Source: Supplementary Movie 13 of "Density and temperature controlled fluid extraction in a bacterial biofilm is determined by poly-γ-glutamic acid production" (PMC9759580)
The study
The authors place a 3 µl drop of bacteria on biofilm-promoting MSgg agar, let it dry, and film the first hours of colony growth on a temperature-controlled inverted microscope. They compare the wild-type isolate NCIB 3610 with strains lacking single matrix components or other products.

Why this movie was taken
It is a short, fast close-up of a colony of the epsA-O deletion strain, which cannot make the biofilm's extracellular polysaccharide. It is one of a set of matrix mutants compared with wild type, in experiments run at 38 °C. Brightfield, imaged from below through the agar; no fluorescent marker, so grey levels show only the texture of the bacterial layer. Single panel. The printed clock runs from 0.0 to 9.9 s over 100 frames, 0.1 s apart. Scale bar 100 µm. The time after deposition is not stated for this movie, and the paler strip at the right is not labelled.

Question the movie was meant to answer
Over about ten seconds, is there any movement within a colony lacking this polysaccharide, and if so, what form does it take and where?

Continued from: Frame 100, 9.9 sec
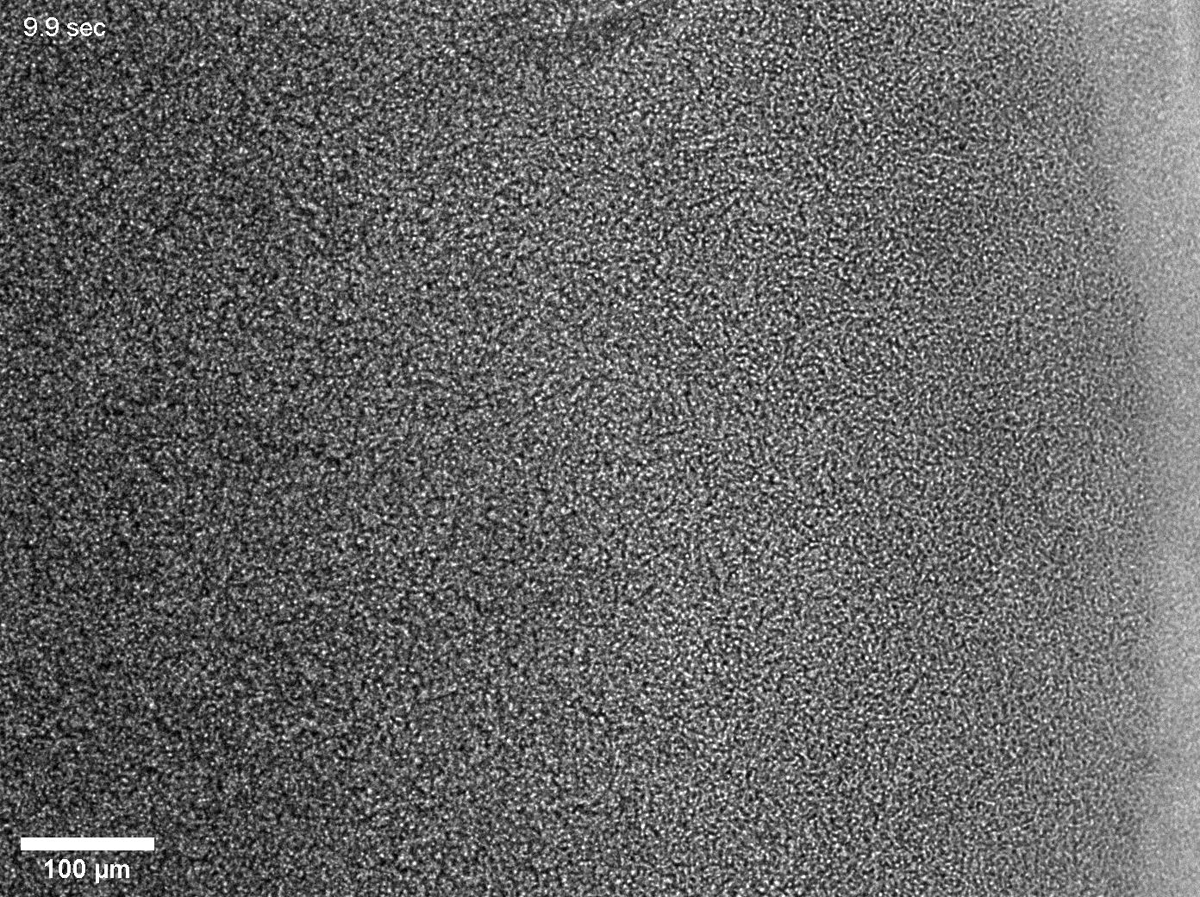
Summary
The colony is a dense layer of *Bacillus subtilis* rods on agar, lacking the epsA-O polysaccharide and, from other work, the EpsE flagellar clutch encoded in the same operon. Throughout 0.0 to 9.9 s its cells swim collectively. Within about 300–400 µm of the margin, groups of grains, probably overlapping cells, travel together as short streams and as whirls roughly 30–40 µm across that turn in both senses, often in opposed pairs. Typical speed is 5–6 µm/s within about 200 µm of the edge, and streams reach about 13–15 µm/s. Whirls form and decay over about half a second to a second, though some last longer, and there is no slowing. Motion weakens inward, to about 2 µm/s in the deep interior, where the texture lasts about half a second rather than 0.2 s. Cells move up to the margin, but the boundary and the oblique feature stay put, and streams in different directions cancel, so the layer neither slides nor visibly spreads. Flagellar swimming is the probable driver; growth is far too slow. Remaining TasA or BslA, if made, does not lock the layer.

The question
Answered for this strain. Yes, there is movement, and it is collective: transient whirls and streams, resembling the turbulence of dense swimming bacteria, concentrated in the band behind the margin and much weaker in the deep interior. Examples are an outward stream between two opposed whirls about 50 µm from the edge (0.0 to 2.9 s) and a stream about 150 µm inside it (3.6 to 5.0 s). There is no net outward transport. Camera noise is too weak to explain the motion. Single rods are unresolved, and overlapping flows in the darker, probably thicker interior could make it look slower than it is. The movie cannot show whether losing the polysaccharide causes this mobility, or that flagella are required.

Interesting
1. Collective flow is strongest about 50–250 µm from the margin and fades inward. Cells near the edge may have more oxygen, or more of them may be swimmers; a thicker interior could also average opposing flows away. High confidence in the gradient, low in its cause. Test: sparsely label cells and image them at several depths, with a SigD-dependent reporter and an oxygen sensor.

2. Vigorous flow coincides with a still margin. In a swarm colony, internal flow was likewise fast when the edge advanced slowly (PMC4613199), and surface tension of the colony's water can hold swarming cells back (PMC4616241). High confidence in the contrast, low in its cause; ten seconds is too short to judge growth. Test: film for hours at several agar wetnesses, with surfactin and flagellin (hag) mutants.

3. Whirls and streams outlast the grain pattern passing through them, so the flow belongs to the group. Their 30–40 µm size may be set by layer thickness or by the balance of propulsion and drag. Moderate confidence. Test: measure whirl size against colony thickness and cell length, and compare wild type, a strain lacking only EpsE's clutch activity, and one lacking only polysaccharide synthesis.

